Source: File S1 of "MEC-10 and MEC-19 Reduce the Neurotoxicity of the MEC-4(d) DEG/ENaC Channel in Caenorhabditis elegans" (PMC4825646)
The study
The authors screened C. elegans for genes that modify the death of touch receptor neurons caused by MEC-4(d), a hyperactive DEG/ENaC sodium channel subunit. One gene found, mec-19, encodes a small nematode membrane protein. They study its relation to MEC-4 in worms and in Xenopus laevis oocytes injected with cRNA.

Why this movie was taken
To ask whether MEC-19 is part of the MEC-4 channel complex. MEC-19 was tagged at its C terminus with EGFP or mCherry and expressed in oocytes with MEC-4; the oocyte surface was imaged by total internal reflection fluorescence (TIRF) microscopy, which shows molecules at or very near the plasma membrane. Single field: the first frame is red and the last is green, probably mCherry and EGFP imaged one after the other. Red is probably MEC-19::mCherry and green EGFP-tagged MEC-4, but the file does not say, so this assignment is unsure. Frame interval and scale are not given.

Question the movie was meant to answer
How do the tagged MEC-19 and MEC-4 spots behave over time at the oocyte surface, and how do their positions compare?

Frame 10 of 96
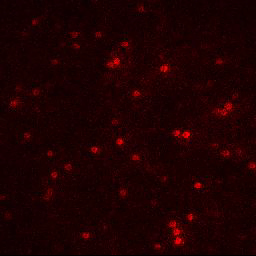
The oocyte here is a living test tube: it translates injected cRNA, inserts the foreign membrane proteins along its secretory route, and displays them at its surface. MEC-4 is a DEG/ENaC subunit that forms trimers alone or with MEC-10; in worm touch neurons MEC-2 and MEC-6 raise its current, MEC-6 acting largely from the ER (PMC10148893). The hyperactive MEC-4(d) form leaks cations and kills the neuron, so a small membrane protein such as MEC-19 could restrain it by joining the channel, or by limiting how much channel reaches the surface. Stable partners should share spots and move, or stay still, together.

This is the first illuminated frame after nine dark ones, so the puncta do not arrive now: one protein, probably MEC-19::mCherry, is already at or just beneath the plasma membrane. It sits in about fifty separate, sparse puncta rather than a continuous sheet, with only faint signal between them. Most puncta are near the size of a blurred point, so each could be a single complex or a small cluster. Their brightness varies, which may reflect copy number or depth in the evanescent field, and several lie in pairs or short groups. Some could be vesicles docked under the membrane. One frame cannot show mobility or partnership with MEC-4.

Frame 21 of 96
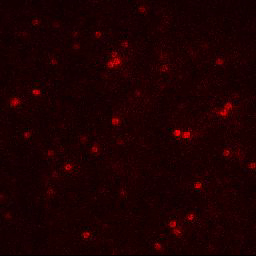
The tagged protein, probably MEC-19::mCherry, is held almost still at the oocyte surface while its light output flickers. Nearly all puncta keep their positions and neighbours, and none visibly glides, merges or splits, so the protein is not diffusing freely over this interval. It is probably tethered to the cortex or another fixed structure. MEC-4-containing channels are themselves relatively immobile in oocytes (PMC10148893), so this stillness would suit MEC-4 as well as MEC-19, and the label stays open.

One member of the close central pair drops almost to background and then returns in the same place, and another punctum nearby dims, recovers and fades again. Such returns fit mCherry blinking better than protein leaving and being replaced, and imply few active fluorophores per punctum. That favours small complexes over large, cargo-filled vesicles. The lowest punctum of the lower cluster vanishes and stays dark here, probably by bleaching, although internalization is possible. Immobility alone does not show binding to MEC-4.

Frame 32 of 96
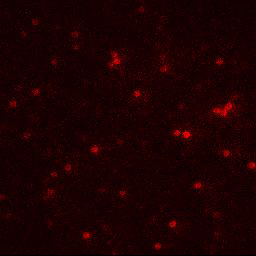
The tagged protein stays anchored at the oocyte surface while individual puncta switch off and on where they sit, so positions persist much longer than light output. The right-hand member of the central pair goes dark for three frames, then returns at the same spot about as bright as before, while its neighbour stays lit. That near all-or-none return again fits blinking of one or a very few mCherry molecules; a brief axial excursion out of the evanescent field is less likely. The punctum up and to the left of the pair, which had faded as the interval opened, blanks for one frame and then recovers its earlier brightness in place, so it is not a new arrival.

Other sites stay changed through this interval. A punctum farther left and only slightly above the pair disappears, as do two members of the lower cluster, probably by bleaching, though internalization would look the same. The left end of the right-hand cluster does the reverse: it brightens from near background over a few frames and stays lit. Recovery from a dark state or new delivery to the membrane could explain that gain. Nothing yet tests MEC-4 partnership.

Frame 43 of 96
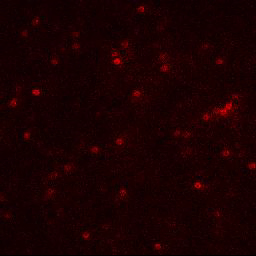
The tagged protein, probably MEC-19::mCherry, remains fixed at the oocyte surface, and neighbouring complexes switch their light output independently. In the central pair the right member goes dark first while the left stays lit; the left then fades to under half, the right returns brightly in its old place, and finally both are dim. A shared focus shift would change both together, so local fluorophore blinking fits better. The intermediate brightness suggests more than one mCherry in some puncta, or blinking within an exposure. The punctum up and to the left of the pair also nearly vanishes once and returns in place.

The last steady member of the lower cluster switches off, while a cluster neighbour thought lost flashes back briefly at its old position. The lower-left member of the upper trio also goes dark and stays so. Bleaching is likely for the lasting losses, although internalization is possible. A punctum above and right of the trio relights at a site that was lit early in the recording and dark since, which fits dark-state recovery or refilling of a fixed site better than a new one. In the last frame a punctum appears beside the right-hand cluster with no visible path from an existing site; delivery remains possible there.

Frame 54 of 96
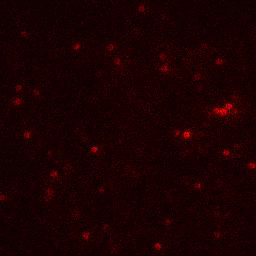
The tagged protein, probably MEC-19::mCherry, still sits at fixed surface sites, and one complex now shows how long such a site can stay dark. The right member of the central pair stays dark for seven frames and across an apparent pause in the recording, then is bright again at its old position and stays lit, beside its dimmer neighbour. Long-lived mCherry dark states probably explain this, although refilling of the same anchored site is possible.

Between frames 50 and 51 many sites change at once, more losing than gaining light, while unaffected sites keep their places. The pattern alters far more than between any other neighbouring frames, and not uniformly as a focus change would, so unrecorded time probably passed here. The losses then, including the punctum up and to the left of the pair, need not have been sudden. One far-left punctum also reappears slightly displaced, through limited movement or a neighbouring fluorophore.

The two sites gained earlier do not last: the one beside the right-hand cluster was lit for a single frame, and the one above the upper trio brightens further, flickers and is gone after the pause. MEC-4 partnership remains untested.

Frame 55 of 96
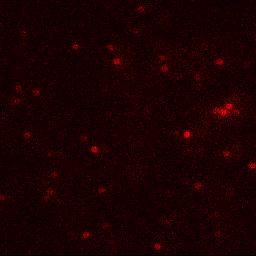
The tagged protein, probably MEC-19::mCherry, stays anchored at the oocyte surface, and this single-frame step brings no clear arrival, loss or movement. Established sites keep their positions, including the bright right member of the central pair and the dense right-hand cluster.

Only light output varies, and neighbouring sites vary in opposite directions. The left member of the central pair dims while its partner stays bright. In the left-hand group, one punctum brightens as the one below and to its left weakens. These changes are no larger than the flicker seen before, so they do not show complexes forming or leaving. Their mixed direction again fits local mCherry blinking and photon noise better than a shared change in depth. The step is too short to exclude slow motion or exchange at fixed sites, and it says nothing about MEC-4 partnership.

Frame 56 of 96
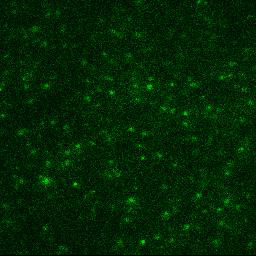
The oocyte surface also carries the second tagged protein, probably MEC-4::EGFP, and this first view of it shows different sites from those of the presumed MEC-19::mCherry. The mCherry puncta have not left the membrane; the recording has switched to the other fluorophore.

The EGFP-tagged protein also sits in discrete puncta, but these are about twice as numerous, mostly dimmer, and lie over more diffuse signal. That could mean more complexes at or just below the membrane, although oocyte autofluorescence and different exposure or display settings could also contribute.

The bright right member of the central mCherry pair has no EGFP counterpart, and the dense right-hand cluster is not reproduced. None of the roughly forty mCherry sites still lit just before the switch has an EGFP punctum centred within a spot's width, where scattered positions alone would give one to three. This argues against most MEC-19 being in stable complexes with MEC-4, provided the two recordings are aligned and little moved between them. Transient contact, or dark fluorophores in shared complexes, remains possible, and one frame cannot show EGFP mobility.

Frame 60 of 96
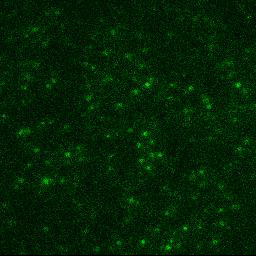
The second tagged protein, probably MEC-4::EGFP, behaves as a mixed population: some puncta are anchored at the oocyte surface, while many others change place or visibility within a few frames. The brightest lower-left punctum and the one near the bottom centre persist in place, so the whole membrane is not drifting. The bright upper-central punctum shifts slightly and then holds its new position, as a loosely tethered complex might, although a neighbouring fluorophore could mimic this.

Elsewhere, the small bright punctum right of the lower-left one stays put and then vanishes, while several sites brighten around the middle of the field. Lateral diffusion, vesicles moving near the membrane, or EGFP blinking could each contribute, and few paths can be followed.

About half the EGFP sites are no longer occupied after three frames, against about a fifth of the mCherry sites over as many. If frame intervals are comparable, that contrast further disfavours one shared, stable complex, but mobile puncta also weaken the position comparison between the sequential recordings. It sits awkwardly with the presumed labels: MEC-4-containing channels in oocytes are reported to be relatively immobile (PMC10148893), so the mobile protein could instead be MEC-19.

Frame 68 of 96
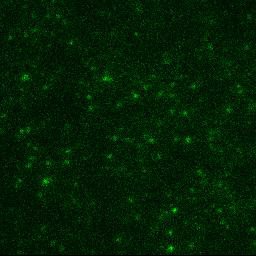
The presumed MEC-4::EGFP population keeps turning over at the oocyte surface: a minority of sites stay anchored while their neighbours come and go. The bright lower-left punctum holds its place throughout. The loose group of puncta in mid-field, by contrast, thins out in steps and is largely gone by the end, so it was not a stable assembly. The bright far-right punctum holds for several frames, then drops to faint remnants; the bottom-centre one goes only at the last frame. These staggered losses, with some sites unchanged, argue against a uniform focus shift. Bleaching, internalization or diffusion could each explain them.

New sites appear at the upper left and lower right and persist for several frames, through delivery, capture of mobile protein or recovery from a dark state. The punctum just below and left of the upper-central one creeps downward by about one spot width, then settles, which suggests slow, confined movement rather than whole-membrane drift. It comes to rest where a fixed mCherry site had been, the one up and to the left of the mCherry central pair. That could mark a shared anchor, but one such match among about fifty sites may be chance. The presumed mCherry puncta showed little comparable movement, which still weighs against one shared, stable complex in general.

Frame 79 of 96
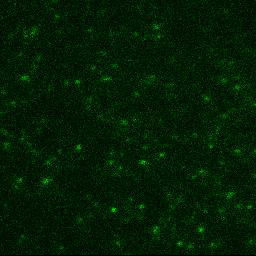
The presumed MEC-4::EGFP stays at the oocyte surface in two modes: a few long-lived anchored sites, and a larger pool that turns over without draining. The bright lower-left and upper-left puncta keep their places throughout. The punctum that had crept to rest near the upper centre also holds its position; it brightens early in the interval, then dims to about a third, so its protein is held while its light, or its copy number, falls. Its former bright neighbour above and to the right has gone.

Anchoring has limits. The site to the right of and above the mid-field holds its place, brightens late and is gone at the end. The right-hand member of the mid-right pair holds, shifts slightly and then is lost from its place. Late release from a tether would fit, but bleaching or a neighbouring fluorophore could look alike.

A loose group also gathers near the bottom and then thins, while new bright puncta appear across the lower half. Bleaching alone would empty the field, so mobile protein, delivery from below or dark-state recovery probably refills it. Autofluorescent granules could contribute. The contrast with the nearly fixed mCherry sites persists.

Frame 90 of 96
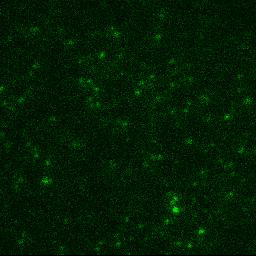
The presumed MEC-4::EGFP is now gathering at one place on the oocyte surface while the rest of its pool keeps turning over. Right of bottom-centre, a faint patch brightens first, then a punctum lights up just below it. Both hold their positions, and the lower one becomes the brightest in the field, with signal now joining the two. The lower punctum is not a new site: it occupies the place where EGFP sat, bright, some ten frames before this interval. The gain therefore suggests recapture of protein at a lasting tether, vesicles settling again near the membrane, or recovery from a dark state. No outward-spreading flash marks a vesicle fusing.

Other sites show how unequal the anchoring is. The lower-left and lower-right puncta persist, and a new site toward the top of the field endures. The punctum that had rested near the upper centre recovers brightness, goes dark for a frame and comes back slightly higher, through a short move or replacement by a neighbour. The upper-left punctum that had held until now is lost, as are two bright ones near the lower middle. Local growth beside such losses fits exchange better than bleaching alone. With mCherry not being recorded, this assembly cannot reveal whether MEC-19 joins it.

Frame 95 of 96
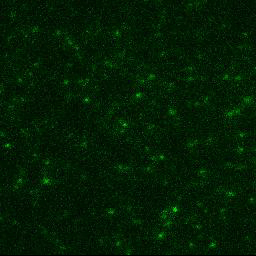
The presumed MEC-4::EGFP assembly right of bottom-centre comes partly apart: its upper signal turns diffuse and fades first, while the lower punctum stays fixed. A loose patch then brightens on that punctum's other side. The earlier gathering was therefore only a brief association around one anchored site, not a growing cluster.

Elsewhere the protein keeps exchanging. The bright site left of the upper-central pair and the group below it are lost, whereas new puncta at the left edge and below the former cluster last several frames. The lower-right punctum creeps slightly upward before dimming, while the one near the upper centre creeps back down to its old resting place. Slow confined diffusion and recapture probably contribute, alongside blinking and movement in depth.

Near the end of the recording, mobile EGFP sites and nearly fixed mCherry sites still look like largely separate populations. Under either assignment of the labels, this argues against MEC-19 being a stable part of most MEC-4 channels, but not against transient contact. Mobility makes the assignment itself doubtful, because the fixed population behaves more as MEC-4-containing channels are reported to do in oocytes (PMC10148893).

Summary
The Xenopus oocyte translates injected cRNA and displays two tagged proteins at or just beneath its plasma membrane. They were recorded one after the other.

In frames 10–55 (frames 1–9 are dark), one protein, probably MEC-19::mCherry, occupies about fifty sparse sites that stay almost fixed while their light flickers. The right member of the central pair repeatedly goes dark and returns in place (frames 16–51), probably through blinking of a few fluorophores. The four-member lower cluster is lost member by member between frames 13 and 35, apart from brief flashes, by bleaching or removal. Many sites change at once between frames 50 and 51, probably because unrecorded time passed.

In frames 56–95 (frame 96 is blank), the other protein, probably MEC-4::EGFP, forms about twice as many, dimmer puncta that are less stably placed. A few are anchored, notably the lower-left site, while many appear, vanish or shift slightly. Near the bottom, one site lit in frames 63–75 relights by frame 82; signal gathers beside it until frame 90 and then partly disperses.

Tethering to the cortex probably holds the fixed sites. Diffusion, vesicle traffic and blinking may all drive the turnover.

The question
The movie answers partly. The first protein's puncta are nearly immobile, whereas the second's turn over: among comparably bright puncta, about three-quarters of the first and one-third of the second are re-found in place 15 frames later. EGFP puncta that can be followed also wander, while mCherry puncta do not. Positions do not match beyond chance. None of the 44 mCherry sites lit in frames 51–55 has an EGFP punctum within a spot's width in frame 56, and over frames 57–95 EGFP visits mCherry sites no more often than shifted positions. This argues against MEC-19 being a stable part of most MEC-4 channels.

It cannot exclude transient contact, because the channels are sequential, their alignment and frame intervals are unknown, and EGFP sites change. The labels are also unsure. MEC-4-containing channels are reported to be relatively immobile in oocytes (PMC10148893), so mobility suggests that the fixed mCherry protein may be MEC-4 and the mobile EGFP protein MEC-19. The poor overlap would stand either way. The movie does not test whether MEC-19 alters MEC-4 surface amount or gating.

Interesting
First, the EGFP protein has a few long-lived or re-used sites amid a changing pool, especially at the lower left and right of bottom-centre. They could be cortical anchors, docked vesicles or autofluorescent granules. I am confident of the persistence, but not of its cause. Uninjected oocytes, faster tracking and actin disruption would help separate these.

Second, one site coincides. An EGFP punctum creeps into place near the upper centre in frames 60–66 and stays for about 20 frames on a fixed mCherry site that was lit until frame 50. It is the only mCherry site occupied for long, and about one in ten random placements gives such a match, so chance remains a good explanation. Simultaneous two-colour TIRF with registration beads and randomized positions, or FRET, would test it.

Third, some mCherry sites switch nearly all-or-none, returning to the same brightness, which suggests few fluorophores per complex; others fade to intermediate levels. I am moderately sure, since exchange at a fixed site could mimic this. Counting bleaching steps with each protein EGFP-tagged in turn, against monomeric and trimeric standards, would measure copy number, and a trimer count would show which population is MEC-4.

